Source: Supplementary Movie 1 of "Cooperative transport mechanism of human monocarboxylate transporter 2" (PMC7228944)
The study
The authors express human MCT2, normal or mutated, in cultured human HEK293T cells, measure how pyruvate and protons cross the plasma membrane, and relate this to the structure of the transporter.

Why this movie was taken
It shows the raw signal behind the basic transport assay. One live HEK293T cell carries MCT2 and pyronic, a genetically encoded FRET sensor of pyruvate inside the cell. The picture is not an ordinary cell image: a spectrometer spreads the cell's emission (excitation 420/20 nm, collected above 460 nm) along the vertical axis into a bright strip. The cyan oval marks the mTFP peak (492 nm), the yellow oval the Venus peak (528 nm). The mTFP/Venus intensity ratio is the readout; a higher ratio means more pyruvate. The cell starts in solution without pyruvate; at 80 s perfusion switches to 0.4 mM pyruvate. A later return to pyruvate-free solution is likely, but its time is not given. One image per 5 s; printed clock 0 to 455 s. No scale bar is visible.

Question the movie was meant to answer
Do the mTFP and Venus emissions change when the external pyruvate is changed, in which direction, and when?

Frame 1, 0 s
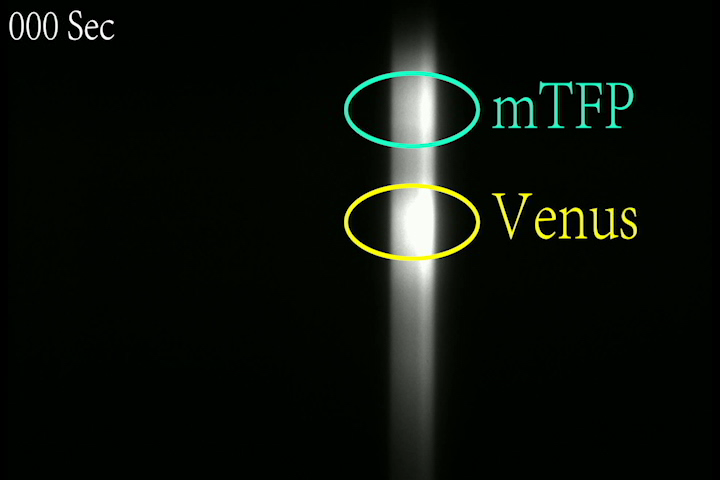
The cell is at rest in pyruvate-free solution, and its sensor is in the low-pyruvate, high-FRET state. Venus outshines mTFP although 420 nm light excites mainly mTFP, so much of the Venus emission must be energy passed on from mTFP. One frame cannot give a concentration, because the ratio is uncalibrated and the Venus peak looks clipped in its brightest part, which could mask small changes there.

MCT2 sits in the plasma membrane and, from other work, carries one monocarboxylate together with one proton, alternately opening its binding site to the outside and the inside. This coupled step moves no net charge, so the pyruvate and proton gradients set its direction. In the cytosol, pyronic holds the bacterial pyruvate-binding protein PdhR between mTFP and Venus. Pyruvate binding changes its conformation and weakens FRET, so mTFP should brighten as Venus dims.

Adding 0.4 mM pyruvate at 80 s will create an inward gradient and test how fast pyruvate enters. The sensor reports net cytosolic pyruvate, which also depends on mitochondrial uptake and lactate dehydrogenase. HEK293T cells probably have some MCT1 of their own, so this cell alone cannot assign all uptake to MCT2.

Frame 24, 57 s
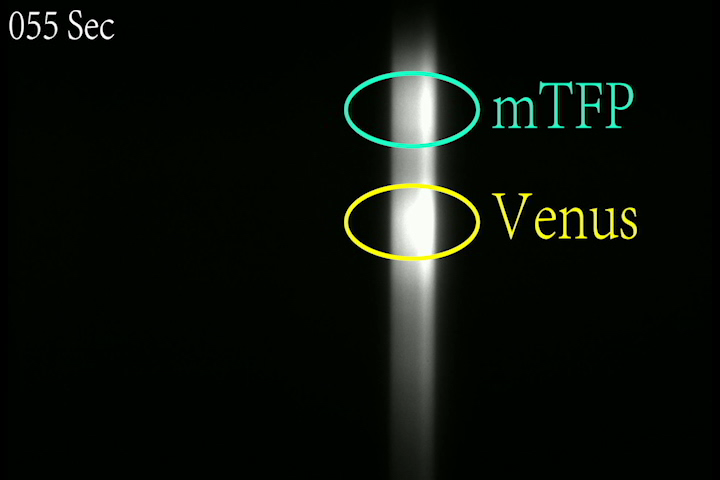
By the printed clock it is 55 s, still before the switch to pyruvate, and the cell shows no uptake event, but its sensor is not perfectly steady. In the dimmer, unclipped part of the cell mTFP brightens slightly while Venus barely changes, so the mTFP/Venus ratio has crept up by 4 to 5% since 0 s, smoothly and without a step. Pyronic stays mostly in its high-FRET state.

The creep has the direction of a pyruvate rise, but with none in the bath it is more likely sensor drift, for example slow bleaching of Venus, which would also spare mTFP some energy loss. A small real rise in the cell's own pyruvate cannot be excluded. Pyruvate made by glycolysis is probably matched by mitochondrial uptake, conversion to lactate and some export. With none outside, the pyruvate gradient favours exit through MCT2 with a proton, and perfusion would carry the exported pyruvate away. This movie cannot separate these fluxes.

The drift matters for what follows: uptake should appear as a clear break from this slow slope soon after 80 s, not merely as a ratio above the first frame.

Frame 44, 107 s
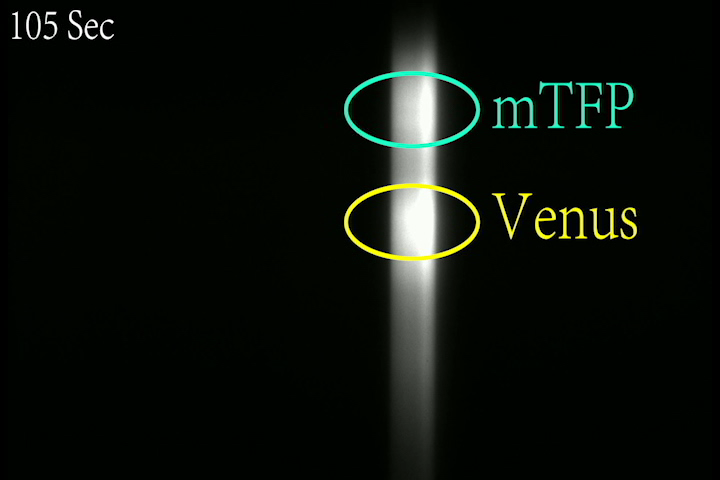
Pyruvate is beginning to build up in the cytosol, about 25 s after the switch at 80 s. The slow baseline creep runs on unchanged through the switch to about 100 s. At 105 s mTFP steps up and Venus dims in its unclipped flanks, by about 2% each, which lifts the mTFP/Venus ratio roughly 4% above the creep. Opposite shifts of that size fit pyruvate binding to PdhR in some pyronic molecules, so that mTFP passes less energy to Venus.

The inward pyruvate gradient should now drive MCT2 to carry pyruvate in, each with a proton. The lag probably combines solution exchange around the cell with the time needed for entry to outpace mitochondrial uptake and conversion to lactate. The movie cannot separate these.

The incoming protons are an unlikely cause of the signal, because pyruvate sensing by pyronic is little affected by pH across the physiological range [PMC3897509]. A continued opposite shift of the two emissions would strengthen the case for uptake.

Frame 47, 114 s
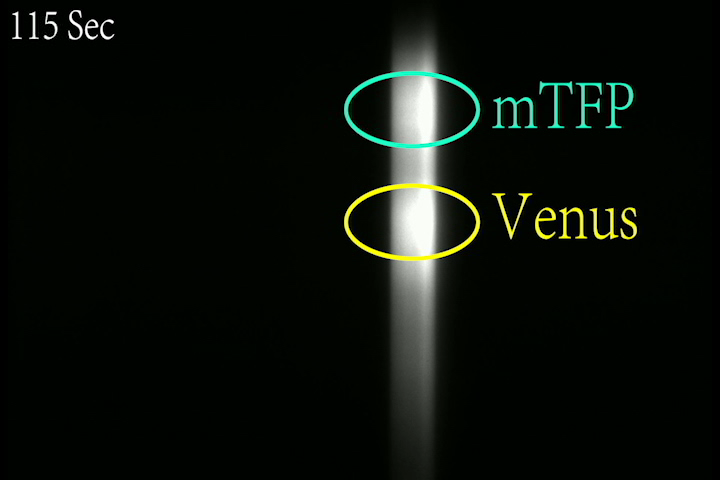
Cytosolic pyruvate is now rising fast, with net entry outpacing removal 30 to 35 s after the switch. Between 105 and 115 s mTFP brightens further while the most intense part of the Venus peak shrinks, and the mTFP/Venus ratio climbs from about 4% to about 12% above the baseline creep. These opposite shifts are what pyronic should give as more of its PdhR domains bind pyruvate and FRET weakens, so they confirm the onset in the last note. Lamp drift, focus or a change in cell thickness would tend to move both emissions the same way.

Venus still outshines mTFP, although clipping hides the true size of its fall. MCT2 is probably importing pyruvate with protons down the new gradient, perhaps alongside native MCT: in other work untransfected-type HEK293 cells also take up pyruvate, and an MCT inhibitor blocks it fully [PMC3897509]. A later plateau would suggest that net entry has come into balance with consumption, or that the sensor is near saturation.

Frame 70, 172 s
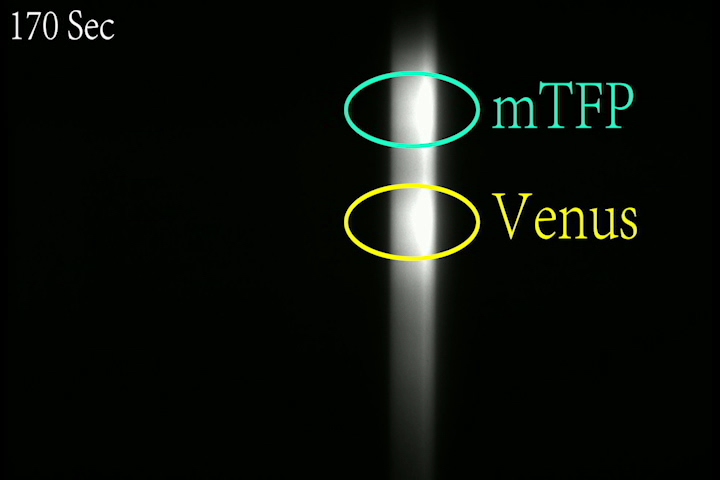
Cytosolic pyruvate has climbed and then levelled off, and more pyronic is now in its pyruvate-bound, low-FRET state. mTFP's most intense zone has grown since 115 s while that of Venus has narrowed, so the two emissions are much closer. Most of this happened early: about 90% of the response was in place by 125 to 130 s, and by about 140 to 150 s the mTFP/Venus ratio stood 16 to 19% above the baseline creep. From there to 170 s it rises no faster than that creep, so net accumulation had largely ended about a minute after the switch.

In other work MCT2 is a high-affinity pyruvate transporter [PMC8508890], so 0.4 mM outside probably keeps its outward-facing sites well filled. Early uptake would then be limited mainly by how many transporters there are and how fast they cycle. As cytosolic pyruvate rose, more should have rebound the inward-facing sites and left again, so net influx should fall even with perfusion constant. PdhR approaching saturation could also flatten the signal. Protons entering with pyruvate are probably buffered and partly extruded by Na+/H+ exchange, but this movie does not measure pH.

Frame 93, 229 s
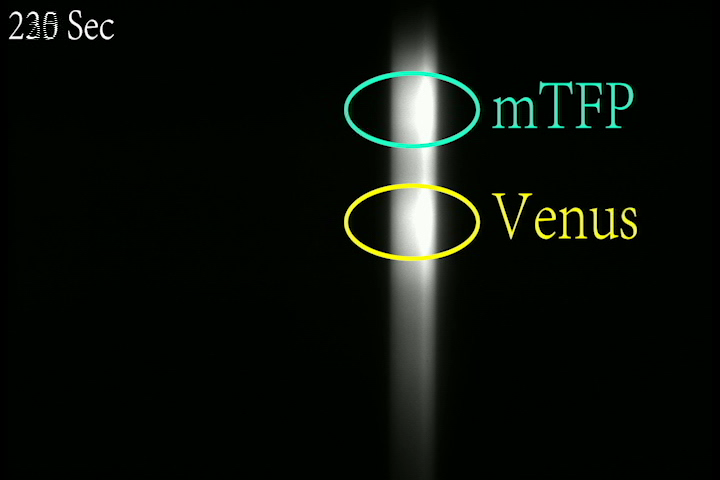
Cytosolic pyruvate holds a plateau, about 150 s after the switch. Since 170 s mTFP has gained little and Venus has dimmed slightly, and the small rise in their ratio, 2 to 3%, is no faster than the creep seen before pyruvate was added. So it need not mean further uptake. Neither emission reverses, so there is no sign yet of pyruvate washing out.

MCT2 need not have stopped: it is probably still cycling, with pyruvate-proton exit now offsetting much of the entry, and the remaining net influx feeding mitochondria and lactate dehydrogenase. In other work glucose-deprived HEK293 cells settle at 30 to 50% of the outside pyruvate for this reason [PMC3897509]. A cytosol slightly more acidic than the bath would also set the transport equilibrium below 0.4 mM, because each pyruvate travels with a proton.

Pyronic is half-saturated near 0.1 mM in that work, so partial saturation could also flatten the response. Removing external pyruvate would test whether the pyruvate-bound state reverses.

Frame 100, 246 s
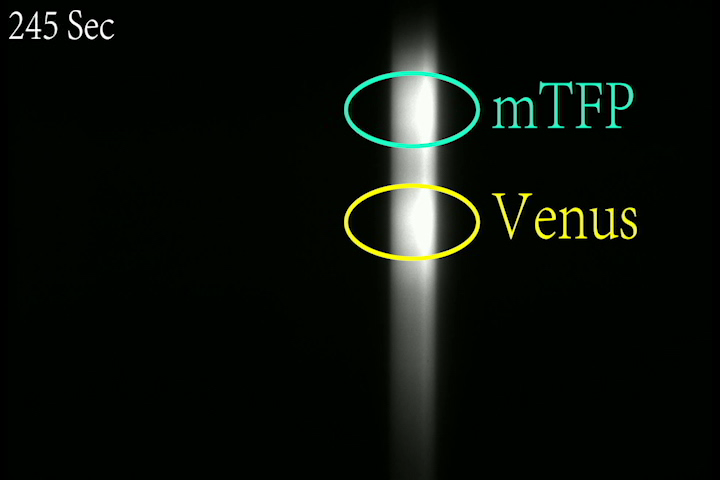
The cell holds its pyruvate plateau to 240 s and then, at 245 s, starts to lose pyruvate. In this one 5 s step the most intense part of Venus widens and that of mTFP shrinks. The unclipped flanks agree: mTFP falls by 1 to 2% and Venus gains 2 to 3%, so the mTFP/Venus ratio drops by about 4%. That is several times the frame-to-frame flicker, and it undoes roughly 30% of the uptake response.

These opposite shifts are what pyronic should give as pyruvate leaves PdhR and FRET recovers. The cell barely moves in this step, so movement does not explain them. The likeliest cause is that perfusion has returned to pyruvate-free solution, although the movie does not mark a switch. The pyruvate gradient would then point outward, and MCT2 should carry pyruvate and protons out while mitochondria and lactate dehydrogenase also consume it. A further mTFP decrease with a Venus increase would confirm a washout.

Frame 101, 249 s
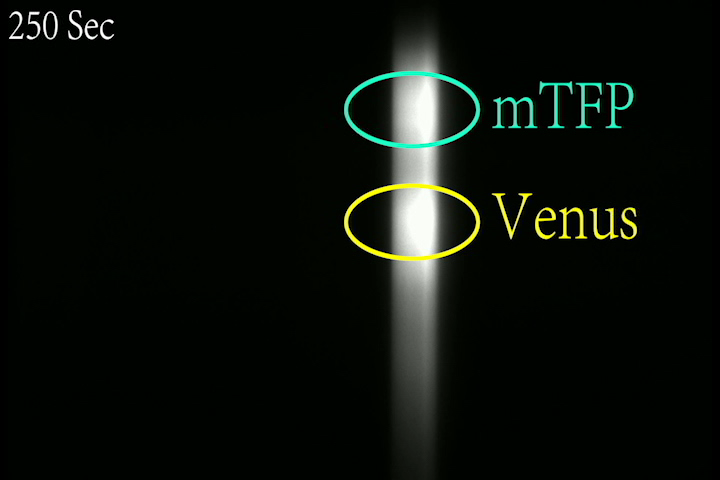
Cytosolic pyruvate is falling fast. Between 245 and 250 s the most intense part of mTFP shrinks while that of Venus widens strongly, and the mTFP/Venus ratio drops by a further 6%. This is the reverse of the uptake response: pyruvate leaves PdhR, and pyronic passes more energy from mTFP to Venus again. The cell also shifts slightly sideways, but the opposite changes persist when the same part of the cell is followed, so movement does not cause them.

The simplest cause is that perfusion has returned to pyruvate-free solution, though the movie does not mark the switch, so the delay cannot be measured. With little pyruvate outside, MCT2 should mainly carry pyruvate and protons outward, while mitochondria and lactate dehydrogenase keep consuming what remains. The sensor itself gives no sign of being locked in saturation.

mTFP is still brighter than in the first frames, but part of that is the slow upward creep that began before pyruvate. Allowing for it, roughly three quarters of the response has already reversed in 10 s.

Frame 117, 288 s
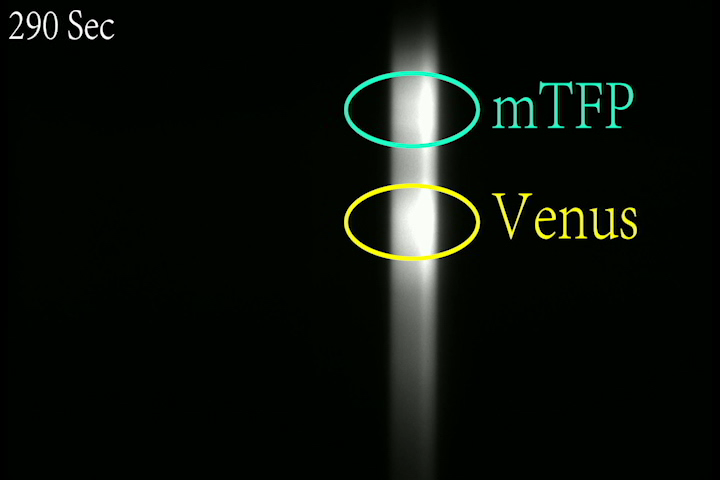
The cell has emptied its cytosol of most of the added pyruvate, and pyronic is back in its pyruvate-poor, higher-FRET state. The fall that began at 245 s runs on to about 255 to 260 s, where mTFP is at its dimmest relative to Venus since about 110 s, and then stops. From there to 290 s the ratio only edges up, by 1 to 2%, with no return toward the pyruvate plateau.

The ratio does not reach its 0 s value: it regains about 60% of the raw rise. The rest is close to what the slow upward creep seen before pyruvate would have added by now, so recovery is probably nearly complete, although some retained pyruvate cannot be excluded.

With no pyruvate outside, MCT2 has probably exported most of the pool together with protons, while mitochondria and lactate dehydrogenase took the rest. In neurons, MCT2 export and mitochondrial oxidation together likewise empty pyronic quickly when fuel is withdrawn [PMC12551602]. The movie cannot split the two. The cell's emission also shifts and spreads slightly toward its dimmer side, in both emissions alike, which is not a FRET change.

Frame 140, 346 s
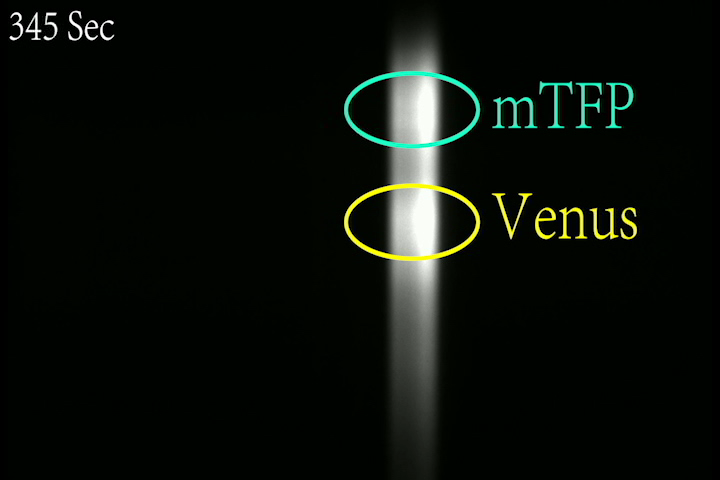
Cytosolic pyruvate stays low through 345 s, with no second uptake response. Followed on the same part of the cell, the mTFP/Venus ratio changes by less than 1% over these 55 s. The dimmer side of both emissions brightens together to about 330 s and then fades together by 345 s, while the cell's edges soften. Such shared changes point to a small shift in focus, position or cell shape, not to pyruvate binding or leaving PdhR.

In pyruvate-free solution the pyruvate gradient favours exit through MCT2, so whatever pyruvate glycolysis makes is probably consumed by mitochondria and lactate dehydrogenase or exported and carried off by the perfusion. The steady low signal shows that these routes keep up with production. It does not show how much MCT2 still carries, because a small outward flux from a small pool would leave no trace here.

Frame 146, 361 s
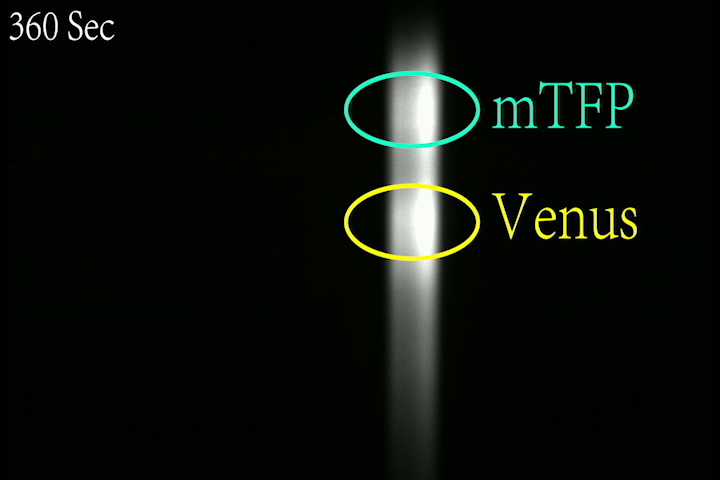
Cytosolic pyruvate remains low at 360 s, about 105 s after recovery ended. Over these 15 s, mTFP and Venus both dim slightly on the cell's dimmer side and keep their balance to within about 1%, so the cell gives no sign of new uptake or of a further fall.

A held low level still needs a balance: glycolysis probably keeps supplying pyruvate, and mitochondria, lactate dehydrogenase and some export through MCT2 remove it as fast. Because the pool is small, the fluxes through MCT2 are probably small too. The steady signal fits continued perfusion without pyruvate, and pyronic, which reports down to about 10 µM in other work [PMC3897509], should have shown a substantial return of pyruvate.

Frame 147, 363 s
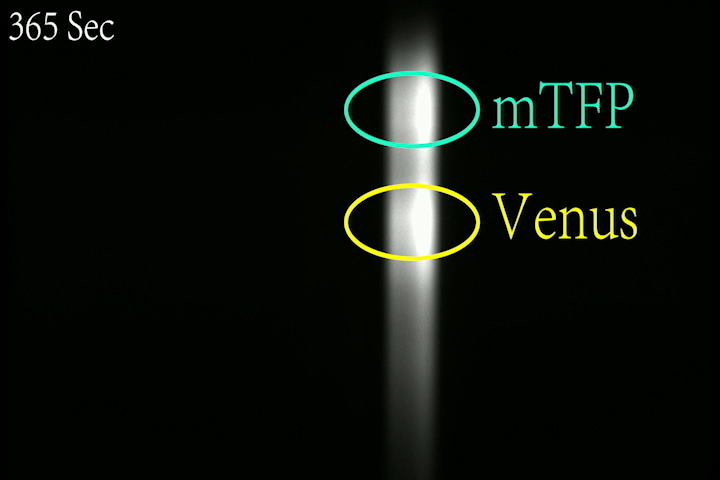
The cell shows no clear change in cytosolic pyruvate over this single 5 s step, to 365 s on the printed clock. Its emission shifts bodily toward the dimmer side, by about 4% of the cell's width, in mTFP and Venus alike, and neither gains clearly at the other's expense when the same part of the cell is followed. That points to a movement of the cell or stage, not to pyruvate binding or leaving PdhR.

Pyronic therefore stays largely pyruvate-free, and the low-pyruvate reading stands: with none in the bath, MCT2 probably carries only a small net flux outward. Five seconds is too short to say more about slow changes in the pool, but a fast uptake step like the one between 105 and 115 s would already have begun to show.

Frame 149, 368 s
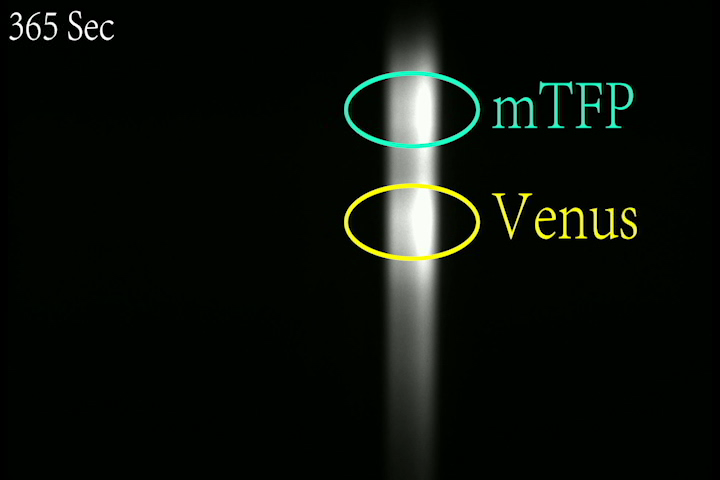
The cell gives no new information here: the printed clock stays at 365 s, so this is the same recorded image shown again, and the unchanged mTFP and Venus emissions cannot count as further evidence for a stable pyruvate level.

The last reading therefore stands, with cytosolic pyruvate low, most of the pyronic unbound and MCT2 probably carrying little net flux in pyruvate-free solution. The next real sample, due at 370 s, is needed to tell whether the cell keeps its pyruvate low.

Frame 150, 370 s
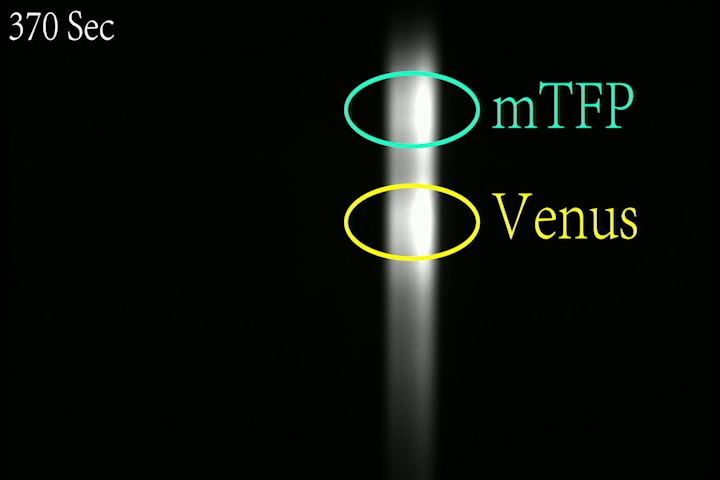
The cell shows no clear change in cytosolic pyruvate at 370 s, the new sample the last note was waiting for. mTFP and Venus keep nearly the same balance as at 365 s. Both brighten slightly together on the dimmer side as the cell's emission drifts a little further that way, so pyruvate has not visibly bound or left PdhR.

This extends the low-pyruvate state to about 115 s after recovery ended. It again fits a pyruvate-free bath, with glycolytic pyruvate consumed by mitochondria and lactate dehydrogenase and any surplus probably leaving through MCT2 with protons. One more 5 s step adds little weight, though: slow changes in a small pool would look the same.

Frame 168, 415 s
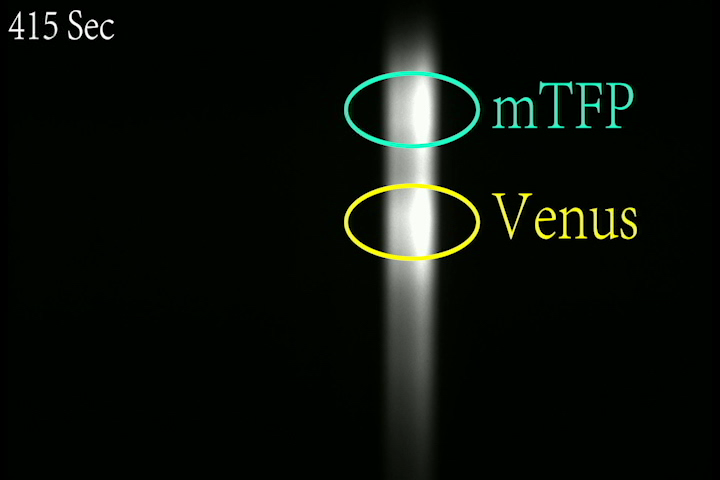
Cytosolic pyruvate shows no new uptake through 415 s. The mTFP/Venus ratio creeps up by about 2% over these 45 s, smoothly and without a step, with mTFP holding and Venus dimming slightly when the same part of the cell is followed. That is far slower than the uptake response, which climbed as much within a single 5 s frame.

The creep is no faster than the one seen before any pyruvate was added, so it is probably the same sensor drift. Slow bleaching of Venus is one candidate; a gradual rise in the cell's own pyruvate from glycolysis is another, and the two look alike here. The cell's emission also drifts further toward its dimmer side with soft edges, in both emissions, so focus or position is changing too.

MCT2 probably still faces a bath without pyruvate and exports what little the cell does not consume. Nothing in this interval shows pyruvate coming back.

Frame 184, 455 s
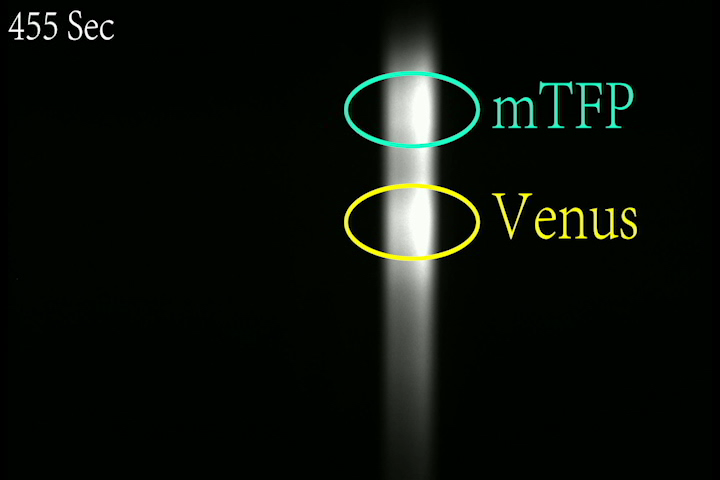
The cell ends the recording at 455 s with cytosolic pyruvate probably low, about 200 s after it emptied. mTFP and Venus both brighten slightly from 415 s, mTFP a little more, so their ratio creeps up by about 1% more without any step. The final ratio lies between the first frames and the pyruvate plateau, but it got there by slow drift and not by a second uptake.

The response thus runs both ways: mTFP rises and Venus falls from 20 to 25 s after pyruvate arrives, about 90% of the change is over by 125 to 130 s, the plateau holds to 240 s, and between 240 and about 255 s both emissions swing back. Pyruvate can therefore leave the cytosol and PdhR within about 15 s. MCT2 probably carried much of it out with protons, but mitochondria and lactate dehydrogenase pull the same way. Cells without MCT2, an MCT inhibitor added just before washout, and a logged perfusion switch would show MCT2's share.

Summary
MCT2 carries pyruvate and a proton together across the plasma membrane, in the direction set by their combined gradients. Inside this HEK293T cell, pyruvate binds the PdhR domain of pyronic and weakens FRET, so mTFP brightens as Venus dims. From 0 to 100 s the cell stayed in a low-pyruvate, high-FRET state, with the mTFP/Venus ratio only creeping up, by 7 to 8%, probably from sensor drift. After the switch at 80 s, uptake became visible between 100 and 105 s and was steepest to about 115 s. About 90% of the response was in place by 125 to 130 s, and the ratio then held a plateau about 16 to 19% above the creep until 240 s, with entry probably balancing exit and metabolism. Between 240 and about 255 s the response reversed: mTFP fell and Venus recovered. From then to 455 s cytosolic pyruvate probably stayed low, with only the slow creep continuing.

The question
Yes: both emissions change, in opposite directions, and they reverse. With pyruvate, mTFP rises and Venus falls, from about 105 s, 20 to 25 s after the switch. Comparing 95 with 140 s shows the uptake most plainly. The return is seen between 240 and 255 s, when mTFP falls and Venus rises; the likeliest cause is a switch back to pyruvate-free solution, which the movie does not mark. The raw ratio regains only about 60% of its rise, but the remainder matches the drift already present before pyruvate, so recovery is probably nearly complete. The opposite directions, also present in unclipped parts of the cell, argue against a lamp, focus or movement cause. Clipping prevents reading the ratio at the peaks by eye, and without an MCT2-free cell the transport cannot be assigned to MCT2 alone, since HEK293 cells have native MCT-dependent pyruvate uptake [PMC3897509].

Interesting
1. The cell loses pyruvate faster than it gains it: the signal takes about 25 s to go from 10 to 90% on entry, but only about 10 s on washout. During washout, export and metabolism pull the same way, whereas during loading they oppose each other; a sharper solution exchange could do the same (low confidence). A dye in the perfusate, with and without blockers of the mitochondrial pyruvate carrier and lactate dehydrogenase, would tell.

2. The ratio creeps upward before pyruvate and again after washout. In the paper's companion recording it also creeps upward in pyruvate-free solution after a washout. Venus bleaching is likely, but a slow rise in glycolytic pyruvate would look the same (moderate confidence in drift). Weaker light, or a pyruvate-insensitive sensor, would separate them.

3. The cell shifts sideways between 245 and 250 s, as FRET recovers, and again between 360 and 365 s, and its emission gradually spreads with softer edges. A perfusion disturbance, drift or defocus is most likely; a volume change as pyruvate and protons leave is possible (low confidence). Volume imaging with a mock switch would test it.

